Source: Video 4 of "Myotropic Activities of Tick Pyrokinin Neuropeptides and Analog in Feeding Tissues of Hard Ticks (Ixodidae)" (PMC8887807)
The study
The authors dissect unfed adult female hard ticks (Ixodes scapularis and Rhipicephalus sanguineus) under physiological saline, apply pyrokinin neuropeptides or a synthetic pyrokinin (PK) analog, and film the feeding tissues to test what these peptides do there. The midgut, reproductive tissue and synganglion (the central nervous mass) are removed before filming.

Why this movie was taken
It looks at the mouthparts of one Ix. scapularis female, 3-4 months old. Printed labels name two conditions, saline and then PK analog (10 µM), on the same tick; they appear to be shown one after the other. An arrow in the analog part marks the cheliceral digits. It is a colour stereo-microscope recording with no fluorescent marker; colours are natural. The analog is probably PK-PEG8, the only one the paper uses. In the main assay, filming began 3 min after each solution was added and lasted 1 min, at about 26 °C; whether this clip follows that timing, its playback speed and its scale are not stated.

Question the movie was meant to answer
Do the cheliceral digits behave the same or differently in saline and in the PK analog?

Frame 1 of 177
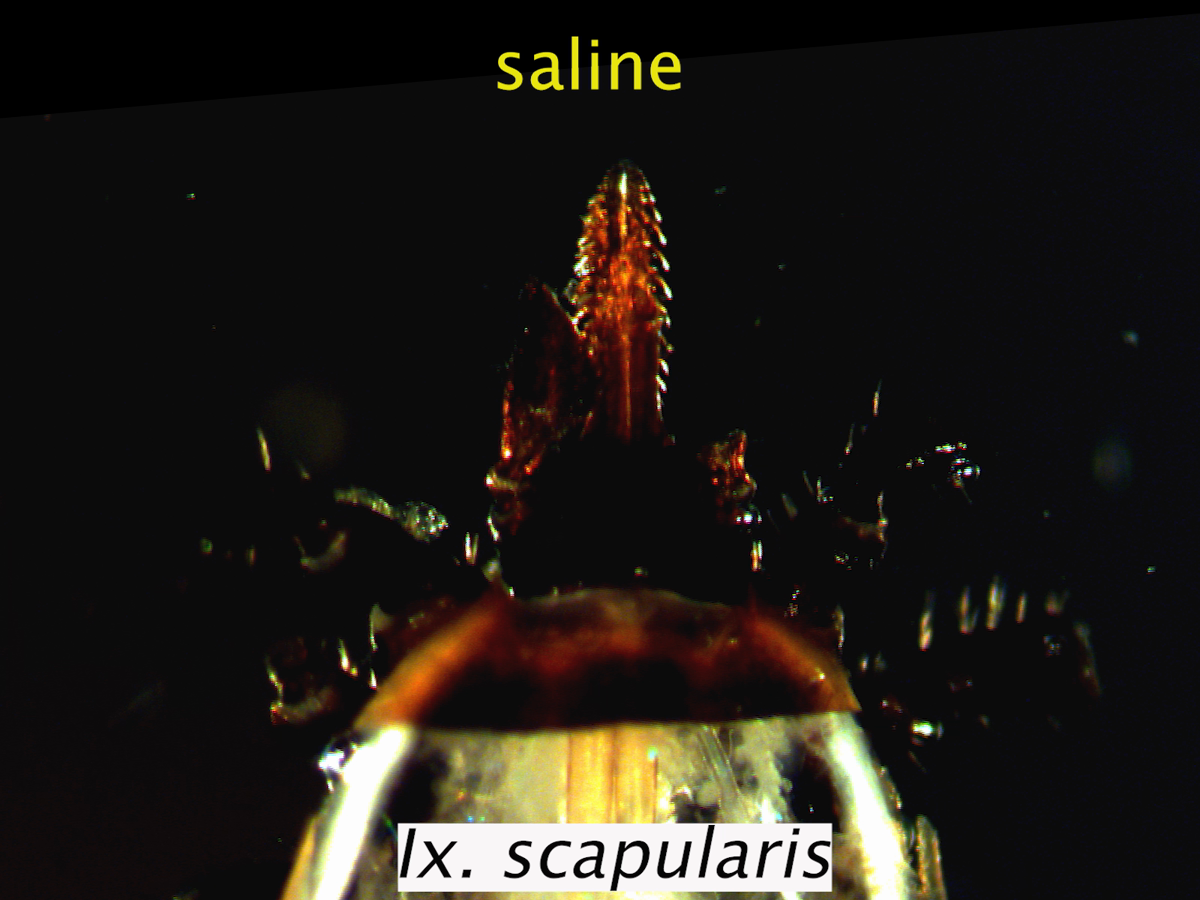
The system is the feeding apparatus of a dissected female tick, now in its saline baseline. The toothed hypostome, whose backward-pointing denticles anchor a feeding tick in skin, projects from the basis capituli. The paired chelicerae lie along its dorsal side and end in small hard cutting digits over its distal part. One palp is clear beside the hypostome, while only the base of the other is evident. Behind the cut edge of the cuticle, the paired rods in the midline may be the cheliceral retractor muscles: in *I. ricinus* the chelicerae are anchored inside the basis capituli and their retractors run back to the level of the second legs (PMC6957509). Pale, lobed tissue beside them may be salivary gland and a clear tube may be trachea.

In feeding ticks the cheliceral shafts retract and the digits move sideways (PMC9272880), so that they cut and grip the skin; muscles in the cheliceral bases are thought to drive the digits. With the synganglion removed, central motor commands are gone, so any response to the analog should arise peripherally, perhaps through pyrokinin receptors on muscle or on remaining nerve endings.

Here the mouthparts are compact and tapered, with no digit clearly splayed to the side, consistent with digits at rest. One frame cannot show whether they are moving.

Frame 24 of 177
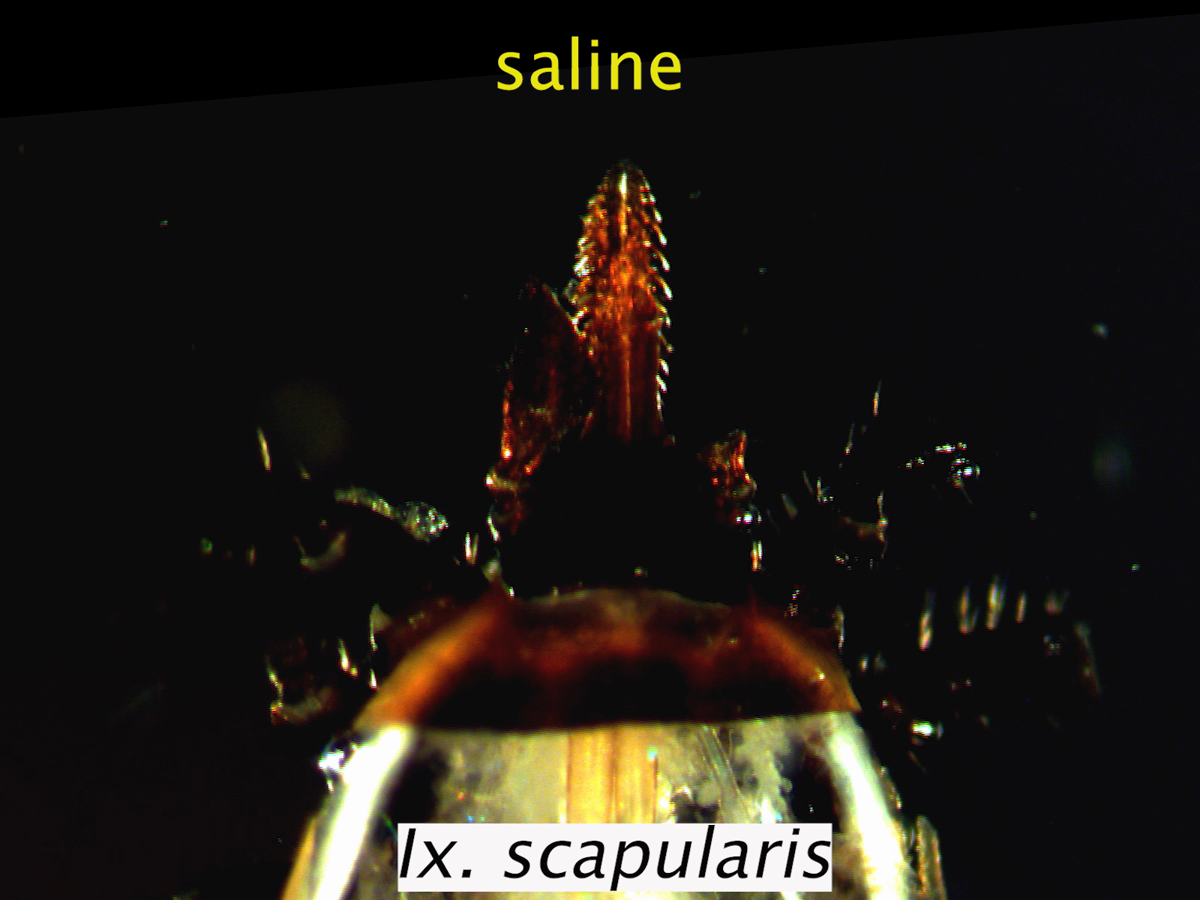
The feeding apparatus stays at rest in saline. The mouthparts keep their compact taper, with no digit moving to the side over the hypostome, and the probable cheliceral retractor muscles behind the cut cuticle do not shorten, so neither the digit muscles nor the retractors show a visible contraction. Small particles drift steadily through the saline meanwhile, so the recording is running and the stillness belongs to the tick.

This strengthens the earlier reading of digits at rest. With the synganglion gone, the cheliceral muscles probably receive no patterned motor drive, and they show no spontaneous rhythm of their own over this stretch. Quiet muscle could still be healthy and excitable, or it could have been damaged in the dissection; saline alone cannot separate these. A response to the analog would show that the muscle can still contract. A twitch shorter than the interval between frames could also have been missed.

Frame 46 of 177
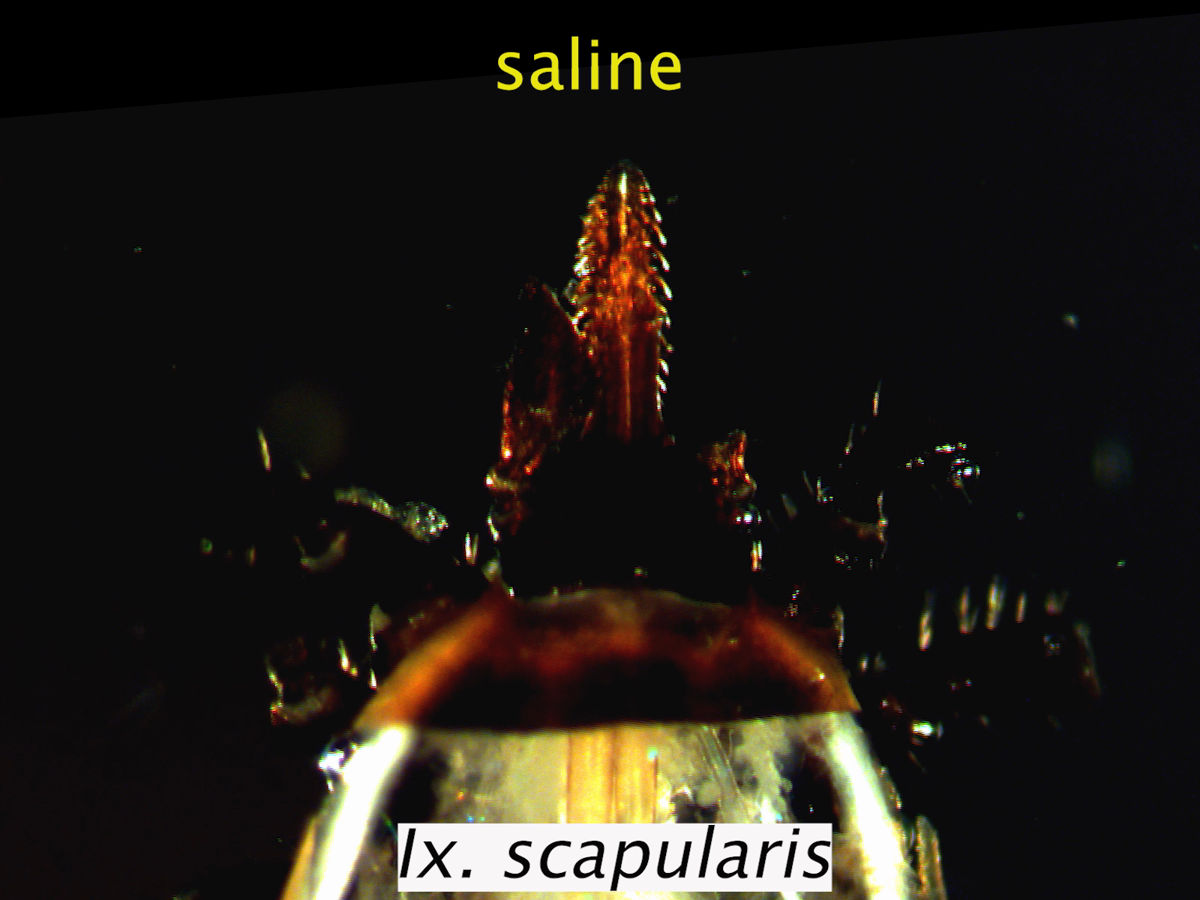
The feeding apparatus is still at rest in saline: the digits stay in place over the hypostome, and the probable cheliceral retractor muscles hold the same length behind the cut cuticle. The remaining palp and the legs beside the body are equally still. Only particles suspended in the saline move, and they drift slowly and smoothly past the tick with no sudden jerk that would suggest a twitching appendage had stirred the fluid nearby.

The quiet has now lasted through every frame so far, which makes a regular, frequent self-generated rhythm in the cheliceral muscles unlikely, though widely spaced contractions remain possible. The baseline is therefore a useful one: if the digits start moving in the analog, that movement would stand out against a still preparation. Whether the muscles can still contract remains untested.

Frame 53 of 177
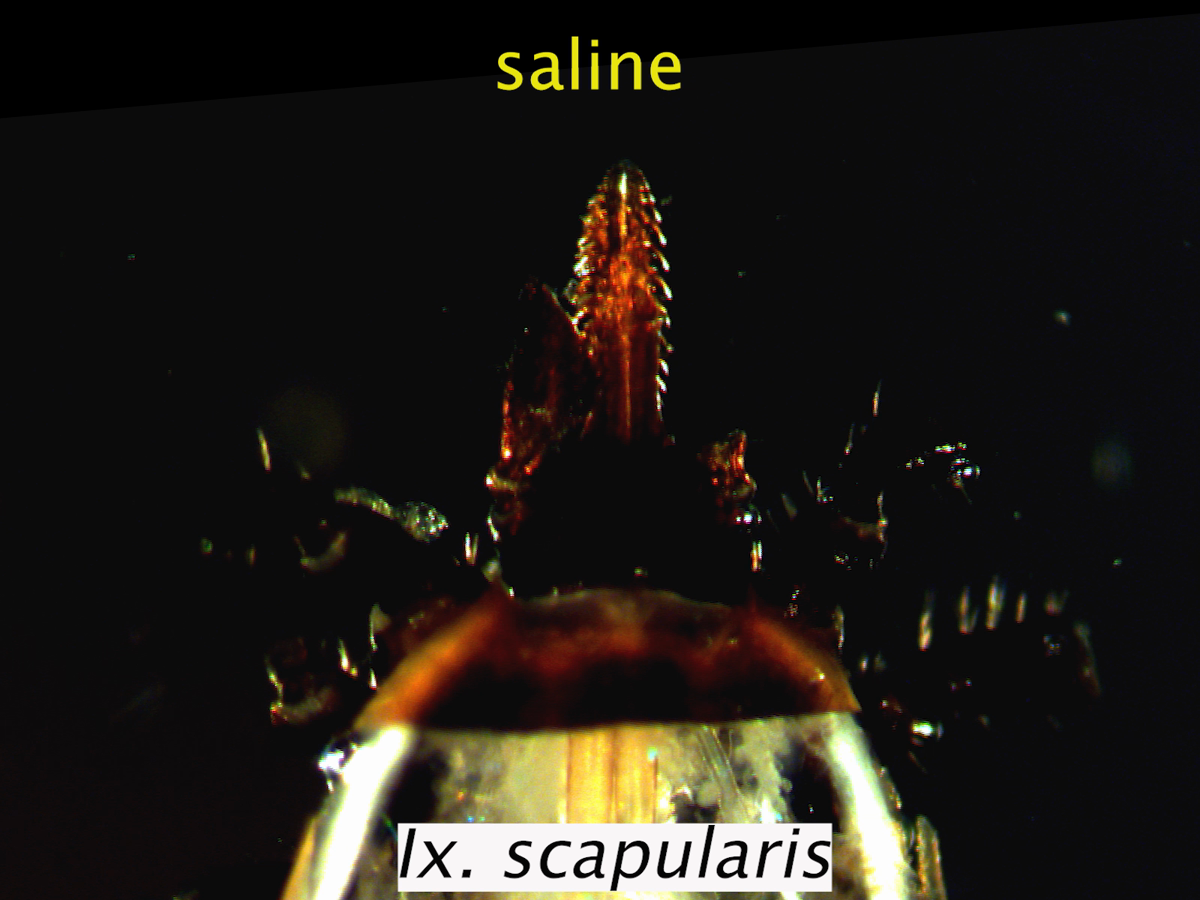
The cheliceral digits remain at rest to the end of the saline record. The mouthparts keep the same closed outline beside the hypostome's denticles, the texture over the hypostome where the digits lie does not shift, and the probable retractor muscles behind the cut cuticle do not shorten. The palp and legs are also unmoved, while suspended particles continue their slow, even drift.

Followed frame by frame, neither this stretch nor the earlier saline contains a digit stroke, which argues against repeated quick twitches as well as slow opening. The digit muscles are therefore producing no visible movement, though weak tension too small to move the stiff digits cannot be excluded. This fits muscle left without central drive, but it does not yet show whether that muscle can still respond.

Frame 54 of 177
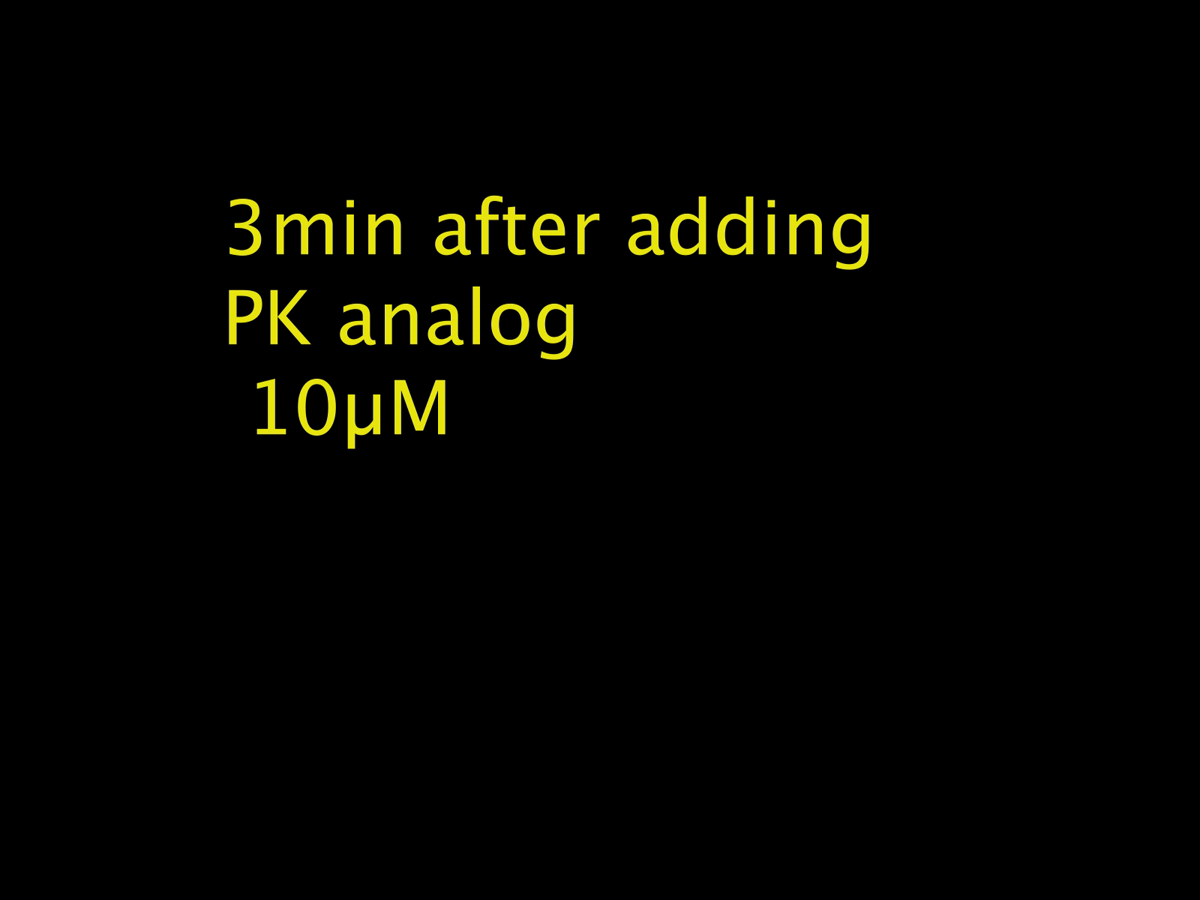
The tick's tissues pass from saline into 10 µM PK analog during a gap that is not shown: a title card replaces the preparation and states that filming resumes 3 min after the analog was added. The saline record therefore ends with no digit or shaft movement seen, and the card settles the timing for the analog half.

During those unseen minutes the analog has probably diffused through the opened body to the muscle. In other arthropods, pyrokinin receptors are G protein-coupled receptors that recognise the peptide's C-terminal FXPRL-amide and typically raise intracellular calcium, which can trigger or strengthen contraction. If cheliceral muscle or its remaining nerve endings carry such receptors, the response could already be under way when the tick reappears, so its onset and latency cannot be measured here. At 10 µM, a response would show that the tissue is sensitive, but not that natural peptide levels do the same.

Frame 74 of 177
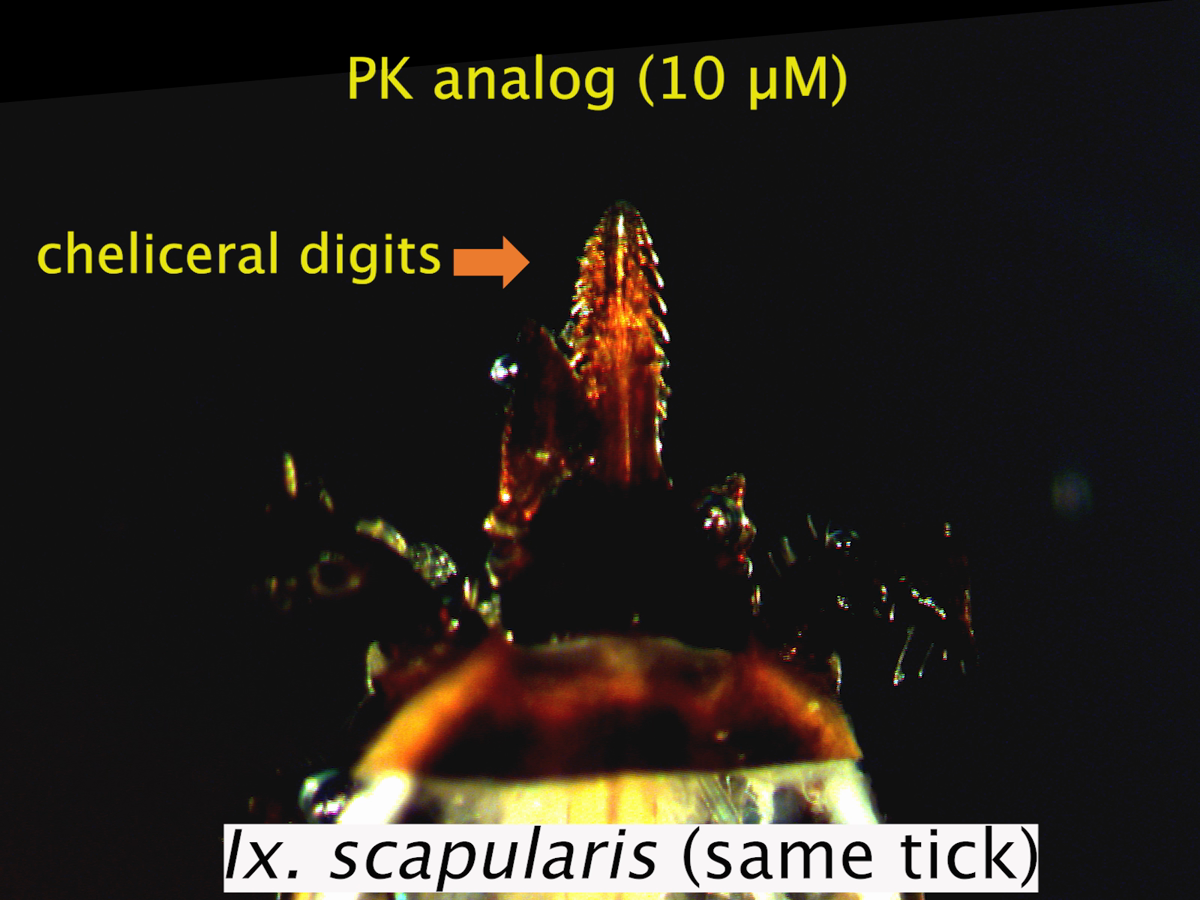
The tick is now in 10 µM PK analog, about 3 min after it was added, and at this instant its cheliceral digits are not visibly splayed. The mouthparts beside the arrow keep a narrow taper within the hypostome's denticles, and the probable cheliceral retractor muscles still run as paired rods behind the cut cuticle. The digit muscles are therefore not locked in an obvious, sustained contracture that holds the digits open.

That does not rule out a response. If the analog raises calcium in muscle or nerve endings in repeated bursts, the digits would flex and relax in turn, and a single moment could fall between contractions. A weak or absent response would look the same here. The preparation was reframed after the gap, so small differences in position from saline cannot be read as retraction. Only movement over the coming frames can separate these possibilities.

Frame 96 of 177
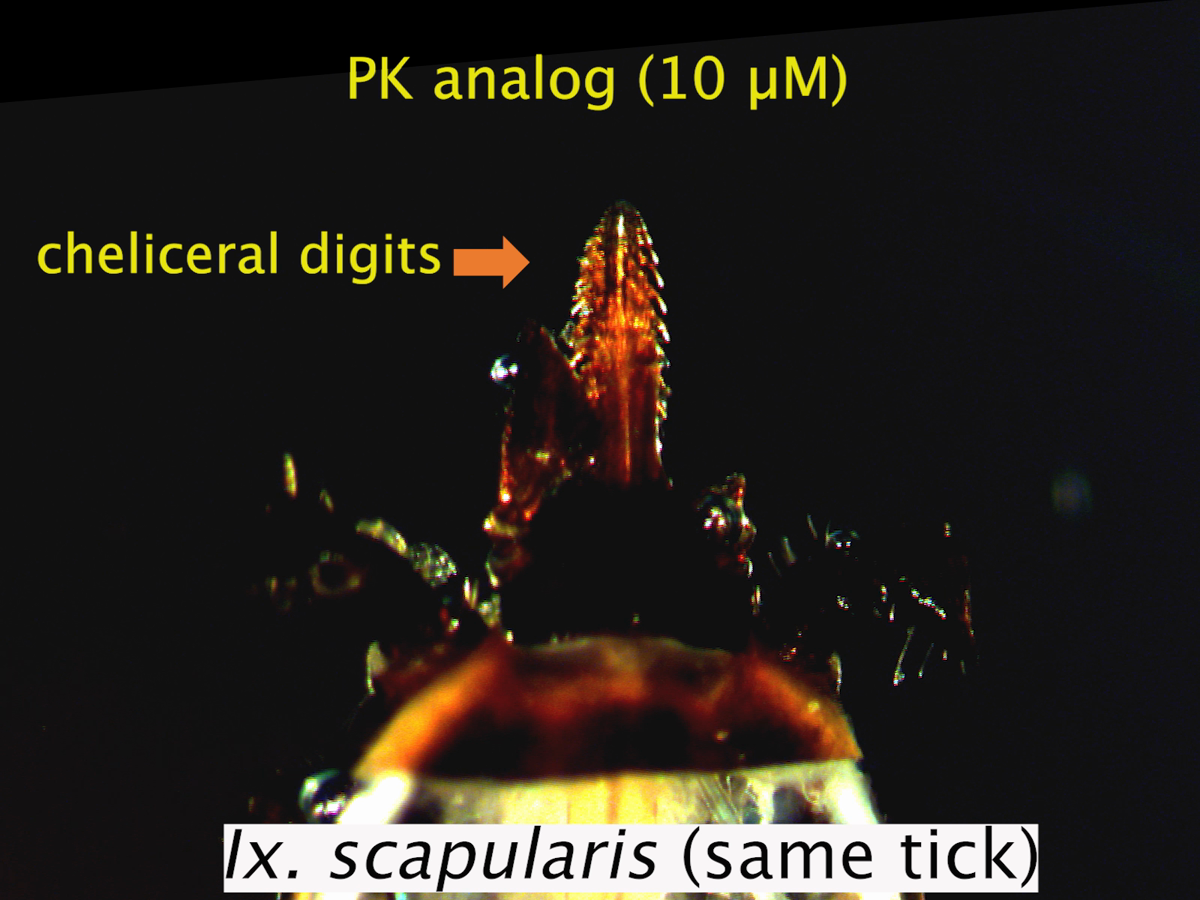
One cheliceral digit is now making repeated outward strokes in the analog. The digit on the side away from the intact palp flicks from the midline toward the hypostome's denticled edge and returns, four times over this stretch, and it is out again at the end. Each stroke is small, a few hundredths of the width of the mouthparts, and is reached within a frame or two. The opposite digit, the midline, the palp, the legs and the probable retractor muscles behind the cut cuticle show no matching movement.

Sideways movement is how these digits work in feeding ticks (PMC9272880), so this is probably contraction and relaxation of the digit's own muscles rather than retraction of the whole chelicera. It shows that at least this muscle can still contract after dissection. With the synganglion gone, the drive must arise in the periphery, in the muscle itself or in remaining nerve endings. No such stroke appeared in saline, which fits activation by the analog. Why only one side moves is unclear; the other may be damaged, or may not have responded.

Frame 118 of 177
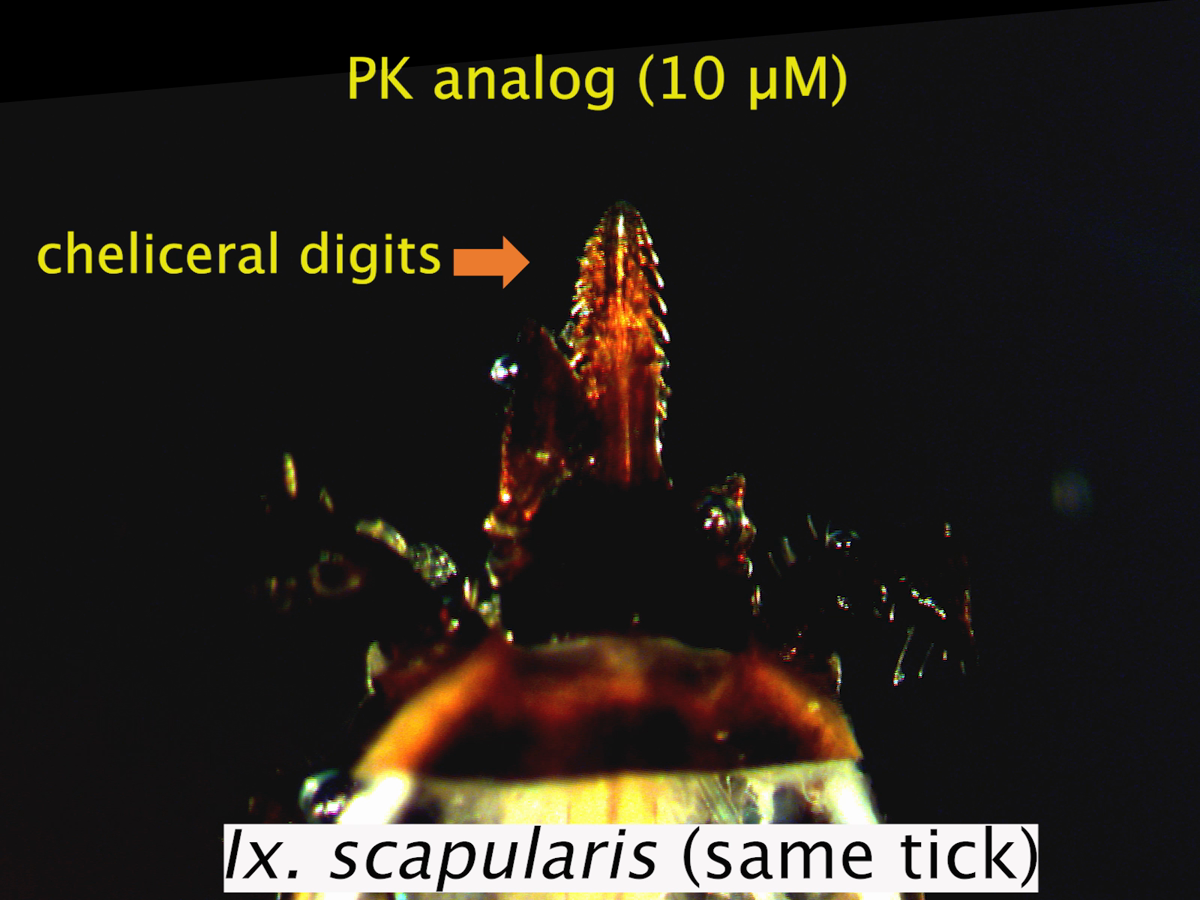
The same digit keeps beating in the analog. It makes four more outward strokes over this stretch, one of them only partial, and is back near the midline at the end. Strokes come about every four to six frames, so the activity persists at much the same pace as when it was first seen, with neither a build-up nor a run-down.

The strokes stay within the toothed edge of the hypostome, which lies beneath the digit, so the mouthparts' outline hardly changes while the digit itself shifts. The opposite digit, the midline and the palp remain still, and the probable retractor muscles do not shorten with the strokes. That restricts the active tissue to the muscles of one digit and argues against a pull from the body wall or drift of the preparation. Repeated calcium rises in this muscle, or bursts from remaining motor nerve endings, could each produce such twitches; this unlabelled movie cannot separate them. The partial stroke suggests that contraction strength varies.

